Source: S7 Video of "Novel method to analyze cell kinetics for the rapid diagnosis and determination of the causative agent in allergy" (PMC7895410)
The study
The authors place granulocyte-rich cells from the blood of volunteers without allergy in a chamber with a gradient of a test sample (patient serum, or medium from lymphocytes cultured with a suspected allergen), film them, and measure velocity and distance to see whether this can serve as an allergy test.

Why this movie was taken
It is one of a dose series (0, 0.5, 5.0 and 50 μg/ml cedar pollen extract, plus a subject without pollen allergy). Here the sample is supernatant from lymphocytes of a subject with cedar pollen allergy, without symptoms at sampling, cultured for 48 h with 0.5 μg/ml extract. Cells were loaded in the lower well and the sample was added to the upper well of an EZ-TAXIScan chamber; gradient length 250 μm, observation area 4 μm deep. Single panel, microscope images without any stated fluorescent marker; colours have no stated meaning. The methods give one image every 2 min; no clock or scale bar is visible in the frames shown.

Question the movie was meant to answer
How do the granulocyte-rich cells behave over time when exposed to this supernatant?

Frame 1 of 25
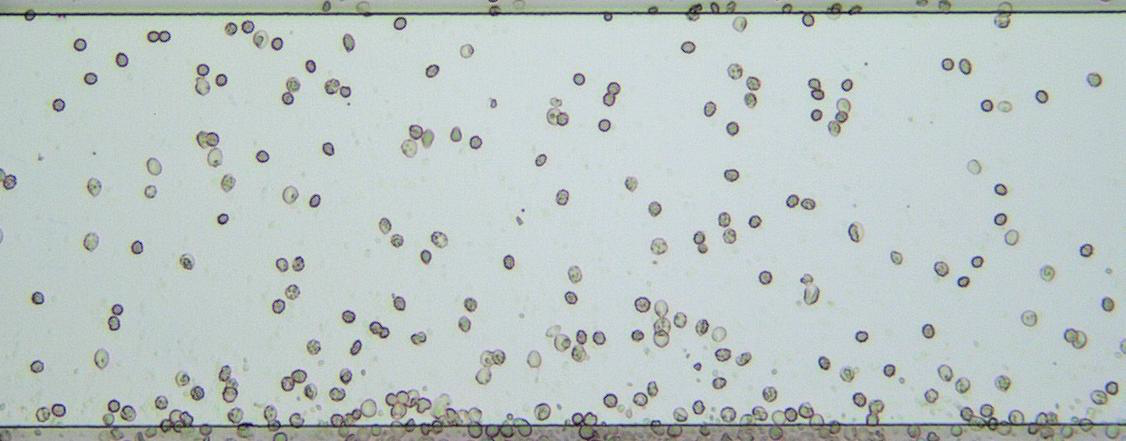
The cells of interest here are blood granulocytes, mostly neutrophils with some eosinophils and a few basophils, from a donor without allergy. Granulocytes normally patrol the blood as rounded cells. When their G-protein-coupled receptors sense a chemoattractant, they polarise, pushing an actin-rich front forward while myosin contracts the rear. The experiment asks whether lymphocytes from a pollen-allergic subject, given 0.5 μg/ml extract, released cytokines or chemokines that change this movement. The supernatant diffuses from the upper well, so its concentration should be highest there and fall toward the cell-loading well across the 250 μm terrace.

In this first frame most cells are rounded or slightly oval, and few show a clear front and tail, so there is little sign of directed crawling yet. Cells crowd the loading edge, but many rounded cells already lie across the terrace and a few sit beyond the sample-side edge. A single image cannot tell whether flow during loading carried them there or they crawled. Two kinds of rounded cell seem mixed: small, dark-rimmed cells, about 7 μm across if the two lines bound the terrace, which are probably leftover red cells, and larger, paler, grainy cells, which could be resting leukocytes or swollen red cells. Red cells cannot crawl, so they could serve as an internal check for passive drift.

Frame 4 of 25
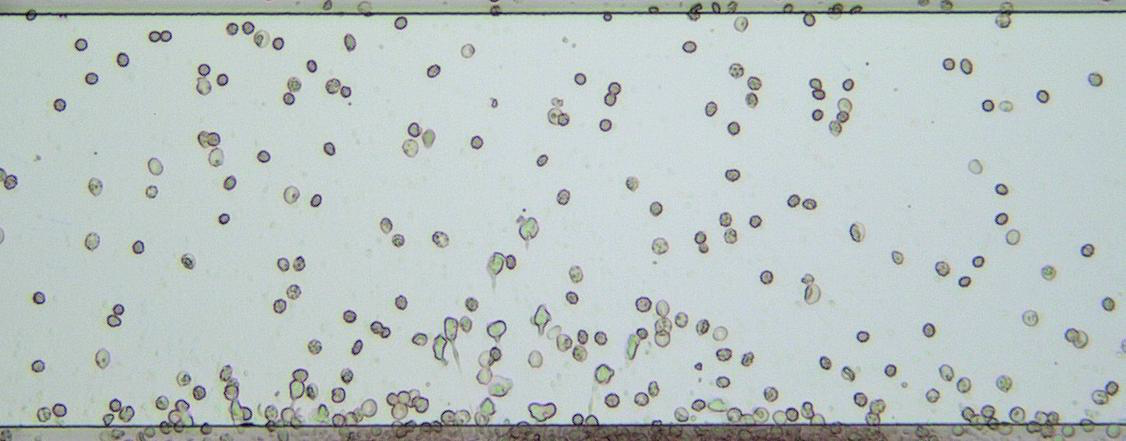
A group of granulocytes has switched from rest to directed crawling. Within 2 min several had polarised and left the loading edge, mostly along one central stretch, and they are moving up the expected gradient. Most have a broad, spread front toward the sample well and a thin tail behind, as expected if actin pushes the front while the rear detaches slowly. Their speed suits neutrophils, which are probably the main crawlers: at one image every 2 min, the foremost cells gained roughly 85 µm in the last 4 min, about 20 µm/min, and are almost halfway across; neutrophils elsewhere reach up to 30 µm/min, severalfold faster than other immune cells (PMC10309577). A chemoattractant such as CXCL8 in the supernatant could drive this, but this movie alone cannot show that it comes from allergen-stimulated lymphocytes.

Nearly all the rounded cells on the terrace stay in place, so flow is not carrying the crawlers. The larger pale cells also remain still, so they are probably swollen red cells or unresponsive leukocytes.

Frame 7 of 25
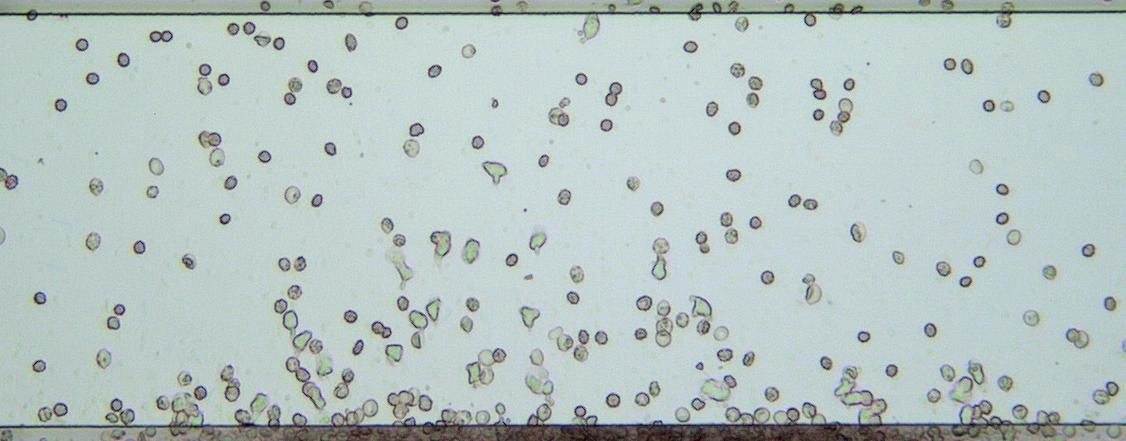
The granulocyte response is now both deeper and wider. The two leading cells keep moving up the expected gradient at roughly 22–28 µm/min, somewhat faster than the earlier estimate. One is now at the sample-side edge and the other has probably passed over it. A third, moving at about 13 µm/min, is only a little past halfway, so responders differ in speed, perhaps through receptor level, priming or adhesion.

More cells are polarising along the loading edge, including flanking stretches where few crawled before. This staggered start could reflect the chemoattractant gradient still building up there, or cells taking different times to leave the crowd. Crawlers keep changing between elongated and broad-fronted, tailed shapes, consistent with repeated protrusion and rear retraction.

Most rounded cells remain in place, and a loose fragment drifts steadily toward the loading well, opposite to the crawlers. This strengthens the case for active migration, though without a control it cannot identify the attractant.

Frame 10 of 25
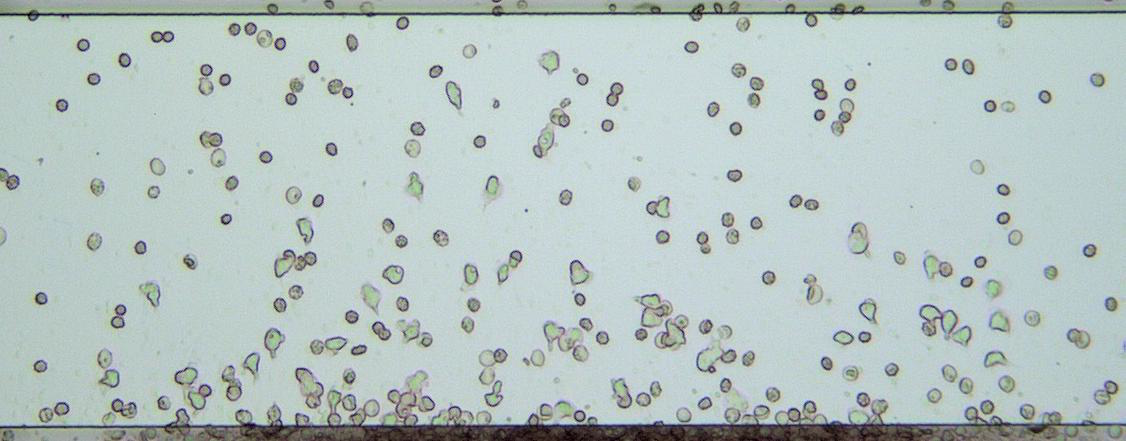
The response has grown from a few leaders into a wave of granulocytes. About six crawlers are now past halfway, compared with two at the previous note, and others have left both flanks of the loading edge. Recruitment along almost the whole edge suggests an attractant spread across the terrace rather than a local leak.

Movement is uneven. One follower advanced about 90 µm in 6 min (15 µm/min), while the earlier slow cell covered only about 65 µm, sped up midway, then slowed near the sample side. Another flattened sideways, almost losing its sharp rim, then climbed more slowly, about 23 µm over the next 4 min (6 µm/min), while becoming compact again. This probably reflects competing protrusions being sorted out before one front wins, although adhesion differences could also contribute.

Crawlers squeeze past rounded cells, and one such cell has turned after contact. A few apparently shift with passing crawlers, but most stay in place, so active migration still explains the advance better than flow.

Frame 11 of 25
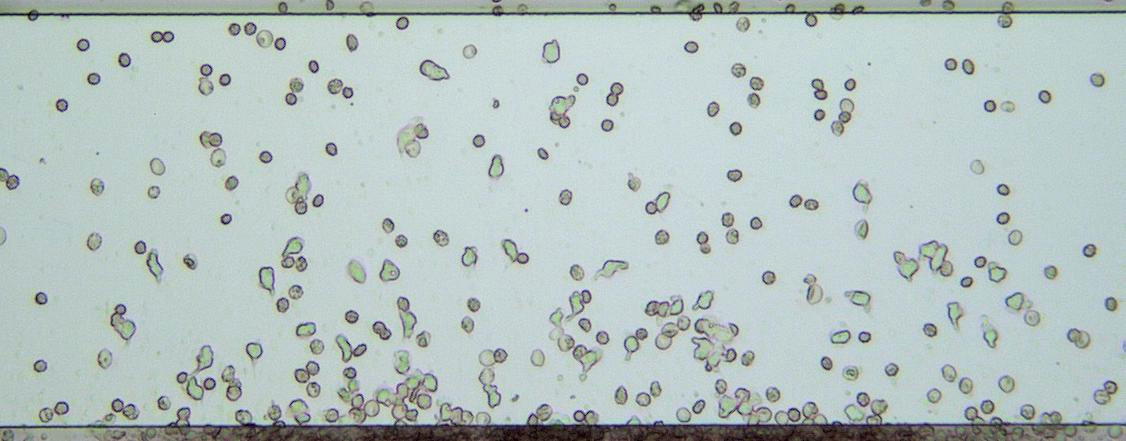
The granulocyte wave keeps advancing, but speed and heading now vary with position. Two crawlers in the middle of the terrace each gain about 27 µm toward the sample well (roughly 14 µm/min), whereas the cell nearest the sample side moves only about 6 µm and the one behind it veers sideways as it advances. Near the source, receptors could be close to saturation or desensitised, leaving little front-to-back difference to read, but with so few cells individual variation explains this equally well.

Shape change and travel can also separate. One mid-terrace cell with a visible vacuole hardly moves, yet its pointed end shifts from sideways to facing the sample well, probably as a new actin-rich front replaces the old one. A very flat neighbour loses its tail and still advances about 17 µm, so flattening alone does not stop migration. More polarised cells gather just above the loading edge, while isolated rounded cells stay put.

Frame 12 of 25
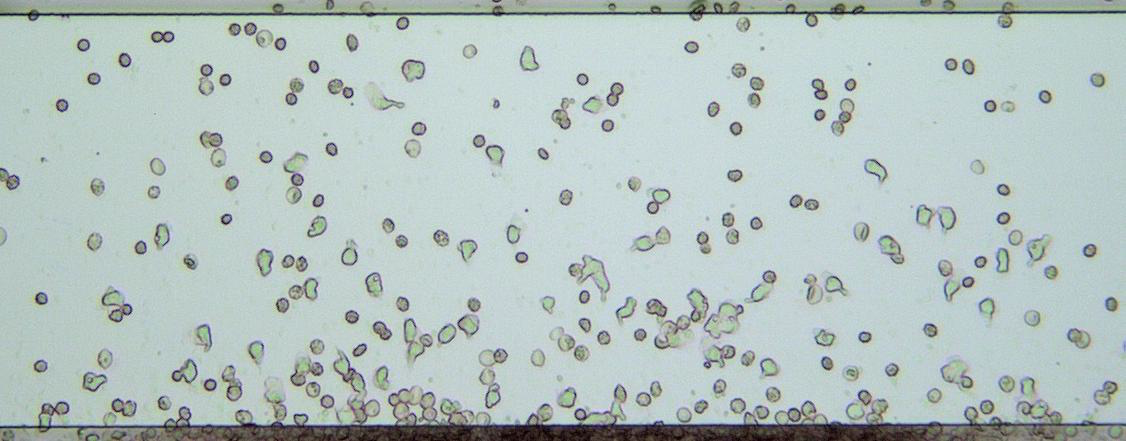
The granulocyte wave is still advancing, but the cells nearest the sample well have largely stopped climbing. The two foremost crawlers move about 12–15 µm almost entirely sideways, and one behind them also slides sideways. A cell slightly farther back leaves its rounded neighbours and advances about 25 µm, trailing a long tail, and several mid-terrace cells gain roughly 14–20 µm. This fits weaker directional sensing near the source, from a shallow local gradient or occupied receptors, though few cells are involved.

The vacuolated cell has moved sideways and slightly back toward the loading well, so the pointed end described earlier may have been its tail or a short-lived front.

In the left mid-terrace, a crawler appears to tow a rounded cell about 16 µm by its tail, while the adjacent pale cell stays put. Adhesion to a granulocyte's rear can therefore probably carry passive cells. Unattached rounded cells remain still, again arguing against flow.

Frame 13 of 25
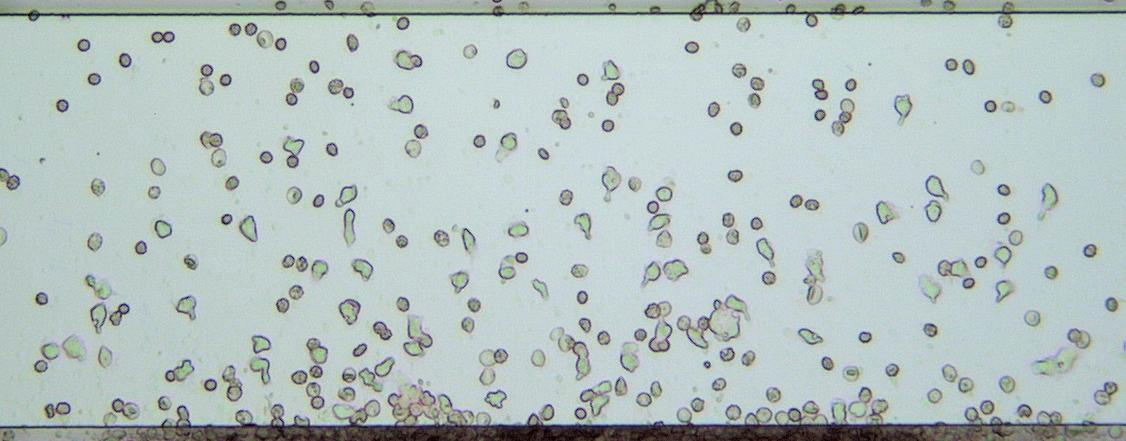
The granulocyte wave keeps climbing, with much of the gain in mid-terrace. There, a crawler advances about 25 µm past a rounded cell that stays put, and one on the right flank gains about 40 µm (20 µm/min). Near the sample well, the two foremost cells shift only about 8 µm, and one has rounded up without a tail, probably a loss of polarity. Yet a neighbour at similar depth still climbs about 20 µm, which weakens the idea that position alone halts cells. Receptor sensitivity may differ between them.

In the left mid-terrace, the rounded cell behind the towing crawler has been drawn a further 11 µm or so toward the sample well, still touching the crawler's rear, while the pale cell they passed has not moved. The repeat strengthens the case for adhesion to the granulocyte's rear.

Not every cell is advancing. In the lower mid-terrace, a cluster remains in place as one broad, flattened outline about 18 µm across, while a tailed crawler lies at its edge. This could be tightly packed granulocytes or a spreading monocyte; the image cannot show whether granulocytes are signalling to each other there.

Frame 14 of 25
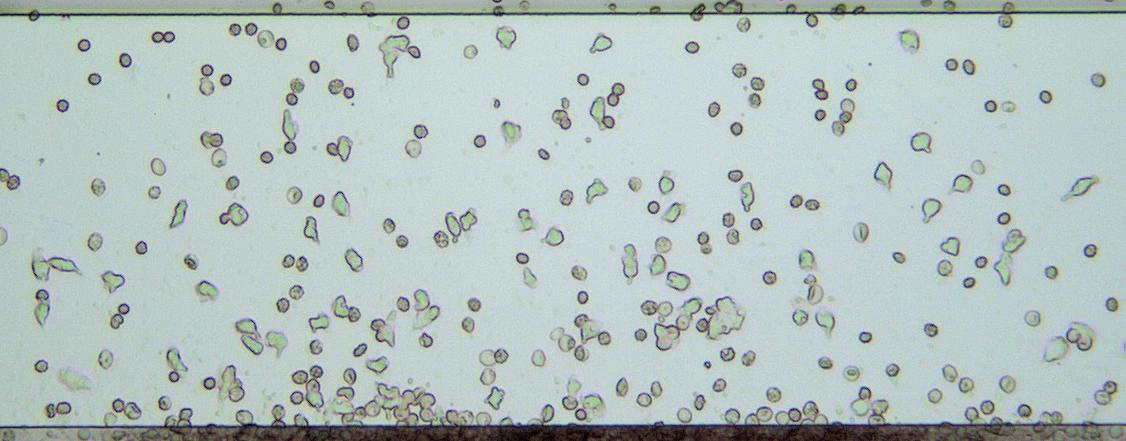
The granulocytes keep migrating strongly toward the sample well, and this interval weakens the idea that directional sensing fails near the source. On the right flank, one crawler gains about 40 µm (20 µm/min) and is now close to the sample-side edge, and another in the upper mid-terrace appears to advance about as far. One of the stalled leaders has also regained an irregular outline and climbed about 13 µm. Its pause was therefore probably temporary, perhaps while it rebuilt a front, rather than permanent desensitisation.

Behind them, crawlers alternate between compact, elongated and tailed shapes as they advance, while one on the far right moves mainly sideways. In the lower mid-terrace, the cluster stays put but now looks broader and more lobed, with cells packed against it. Adhesion, crowding or local signalling could all explain this; only sustained convergence would favour swarming. Isolated rounded cells again hold position, which still argues against bulk flow.

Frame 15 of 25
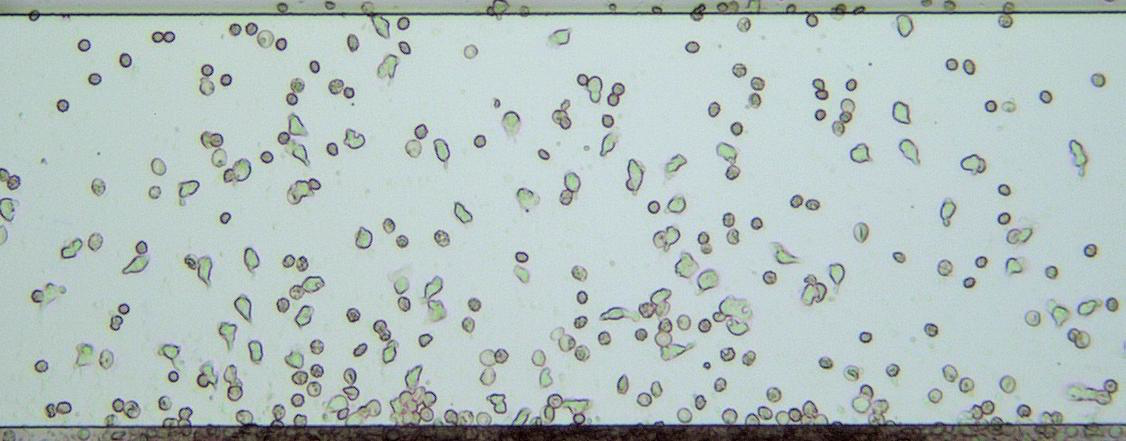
The granulocytes keep climbing as a broad population, and contacts with other cells mostly prove brief. The crawler on the far right that had been moving sideways now points toward the sample well and gains about 19 µm, so individual headings are still being corrected. A leader near the sample edge also edges forward by roughly 10 µm.

In the left mid-terrace, a crawler appears to leave a small rounded cell where it was and climb about 26 µm. Nearby, another squeezes between two rounded cells: the pale one stays, while the small dark one shifts about 10 µm in the direction of travel. Pushing or transient adhesion probably explains such local displacement, since isolated rounded cells remain fixed.

The lobed cluster in the lower mid-terrace is still there but more compact, with fewer cells packed against it. This loosening weakens the case for swarming and suggests crowding or temporary overlap, although a spreading monocyte at its core remains possible.

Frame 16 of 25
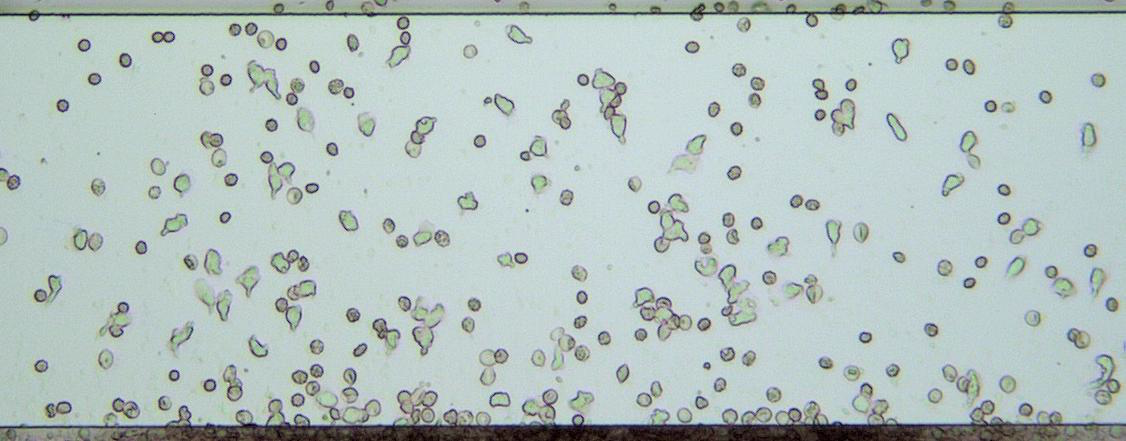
The granulocyte wave keeps climbing, and some leaders are probably completing the crossing. Of the two front cells in the left half, only one remains in view. The other has probably passed over the sample-side edge. Another leader moves about 26 µm almost entirely sideways, so proximity to the sample well still does not guarantee a straight course.

In the upper mid-terrace, about three crawlers now lie in a file beside rounded cells, the rear two having apparently gained roughly 25–30 µm. Tight packing probably channels them, though following one another's signals is possible. A left mid-terrace granulocyte has left the pale and dark cells it was touching, and both stay put, so such contacts are again brief.

The lobed cluster now resolves into a chain of separate outlines stretching toward the sample well, favouring overlapping granulocytes over a single spreading monocyte. Fewer crawlers lie just above the loading edge, so recruitment may be slowing.

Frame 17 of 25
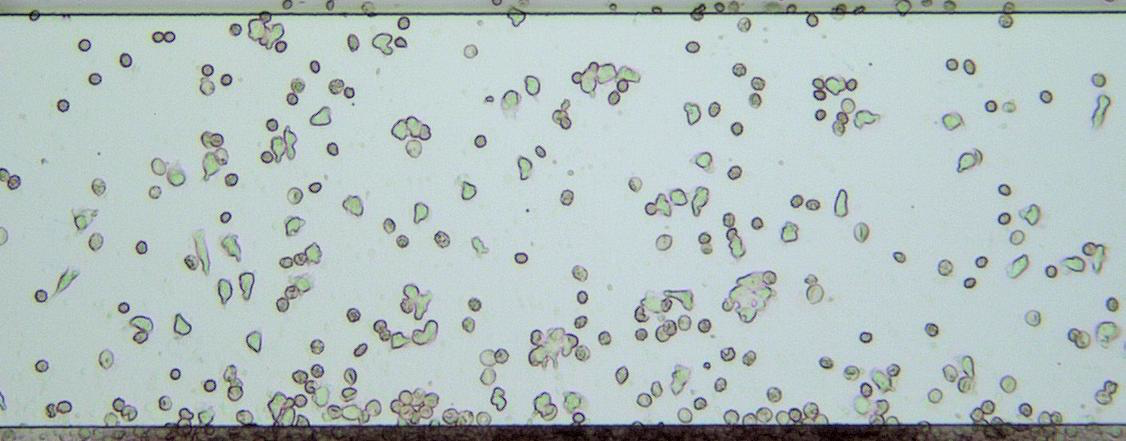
The granulocyte wave still advances, and two leaders reach the end of the crossing. One crawler on the right gains about 26 µm and now lies beyond the sample-side edge, while another further left sits on the edge. On the left, a pair of overlapping crawlers climbs nearly 30 µm, so directed movement close to the source remains possible.

The upper mid-terrace file has become a side-by-side row. The rear cell climbs about 30 µm while the front cells barely rise, which suggests jostling among neighbours rather than stable following. A flattened mid-terrace cell regains a compact shape and sharp rim, moving mostly sideways.

In the lower mid-terrace, one crawler leaves the chain and climbs roughly 19 µm, but where the other separate outlines lay there is now a broad, lobed sheet about 30 µm across. It was therefore probably assembled from several granulocytes. A similar patch has formed nearer the loading edge. Homotypic adhesion or local signals such as LTB4 could contribute, although crowding and overlap remain possible.

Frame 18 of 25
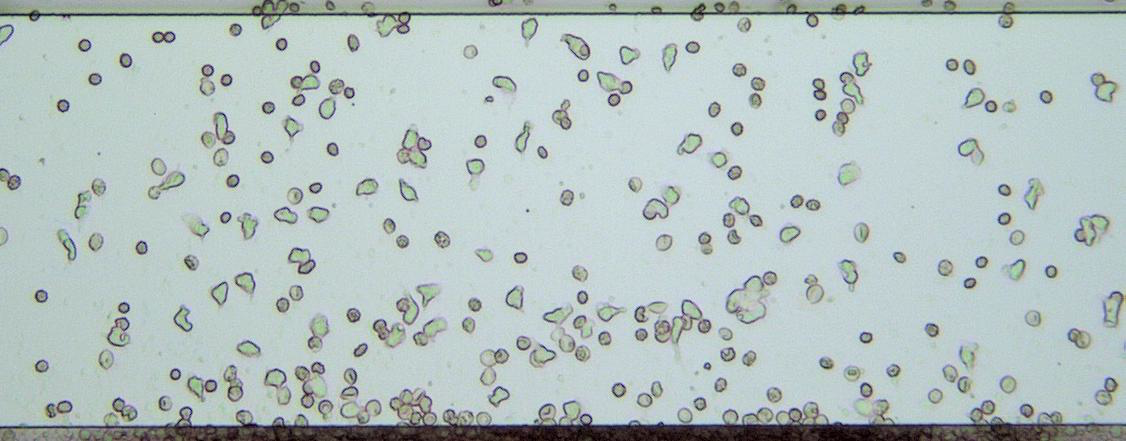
The granulocytes are still migrating toward the sample well, and one of the two recent aggregates has come apart. The patch nearer the loading edge has resolved into separate, irregular crawlers, some about 15–20 µm farther up, so temporary crowding or weak adhesion explains it better than swarming. The broad lobed sheet in the lower mid-terrace stays put, so stronger adhesion or a spreading cell remains possible there.

Near the sample side, the row of jostling cells has fanned out and at least one appears to climb about 20 µm. On the left, a mixed knot of granulocytes and rounded cells has moved onto the sample-side edge: a granulocyte straddles it, additional rounded cells lie just beyond, and two rounded cells that had rested nearby are gone from their places. Crawlers probably pushed or towed them, since isolated rounded cells elsewhere remain fixed.

In the left mid-terrace, a crawler climbs about 23 µm between rounded cells and lengthens; the pale one stays while a neighbour shifts about 7 µm, consistent with contractile squeezing and local pushing.

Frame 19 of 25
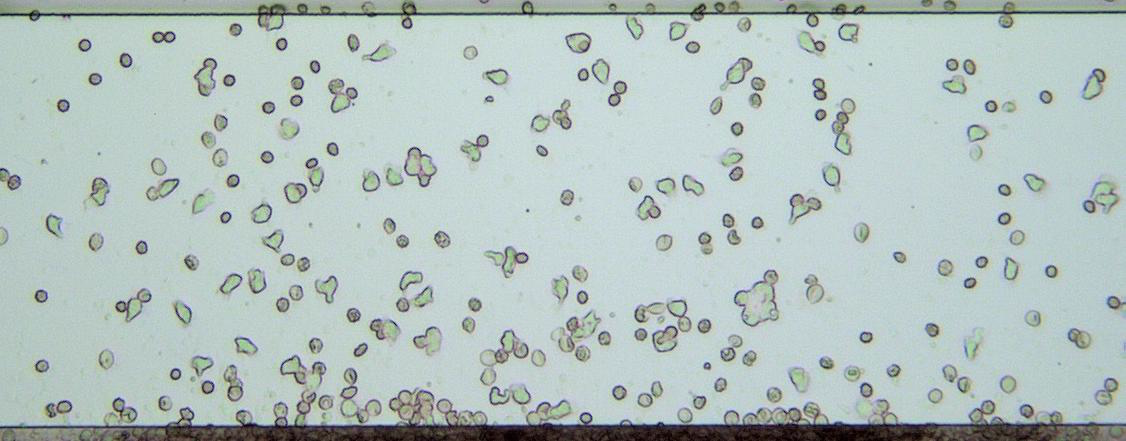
The granulocytes keep climbing, and their contacts with passive cells seem to matter in two ways. In the lower mid-terrace, one crawler leaves a rounded cell in place and climbs about 22 µm (11 µm/min), now with a lobed front and a short tail, so its rear probably detached. On the upper left, another advances about 30 µm from one group of rounded cells to the next.

In contrast, a granulocyte pressed against two dark cells barely moves, and a knot of two granulocytes and two rounded cells rearranges without net advance. Adhesion or obstruction may hold these cells back, although members could have exchanged between images. The traffic also rearranges the passive cells: in the half nearer the sample well, over a third of the rounded cells present at the start have now left their places, mostly where crawlers have touched them, while most untouched ones stay.

Near the sample side, two crawlers climb about 15 µm and another is gone, probably across the edge. A tailed crawler now lies just above a sparse part of the loading edge, so recruitment has not stopped. The broad lobed sheet remains, without clear inward convergence that would support swarming.

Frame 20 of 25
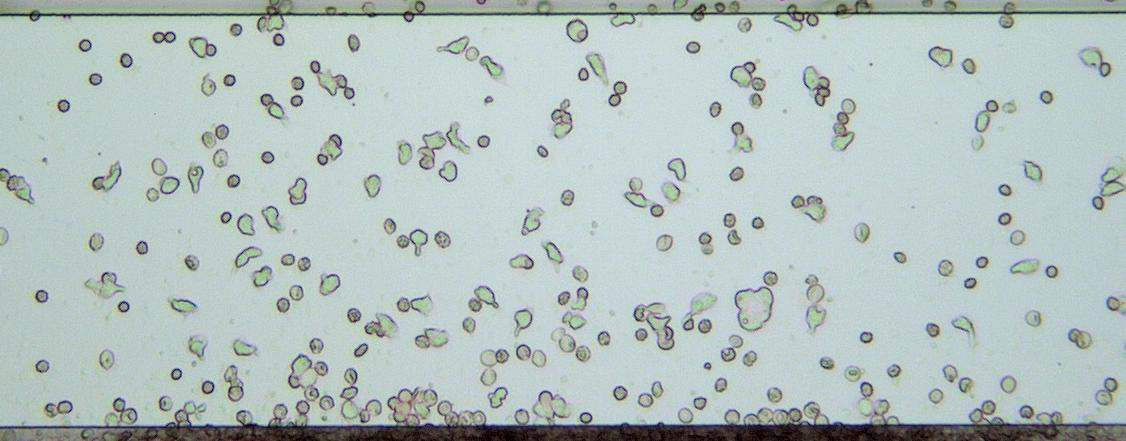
The granulocytes keep climbing, and most of their holds on passive cells prove temporary. The mid-terrace knot of two granulocytes and two rounded cells has opened: separate crawlers now lie around the rounded pair, and one rounded cell has apparently been drawn about 11 µm toward the sample well. A nearby granulocyte has left its dark neighbour, which stays put. One granulocyte still barely moves beside two dark cells, so adhesion or obstruction can last longer in some contacts.

Lower down, a crawler gains about 25 µm (12 µm/min) and lodges between rounded cells that do not move. Its broad body and narrow trailing stalk suggest that the rear is slower to detach than the front is to advance.

The broad lobed sheet in the lower mid-terrace now has a smoother, more continuous outline, roughly 22 by 26 µm. Its area is about four times that of a single crawler, and it formed where several granulocytes lay, so a tightly adherent granulocyte group is likelier than one spread cell such as a monocyte, though that is not excluded. One crawler lies closer to it, too little to establish swarming.

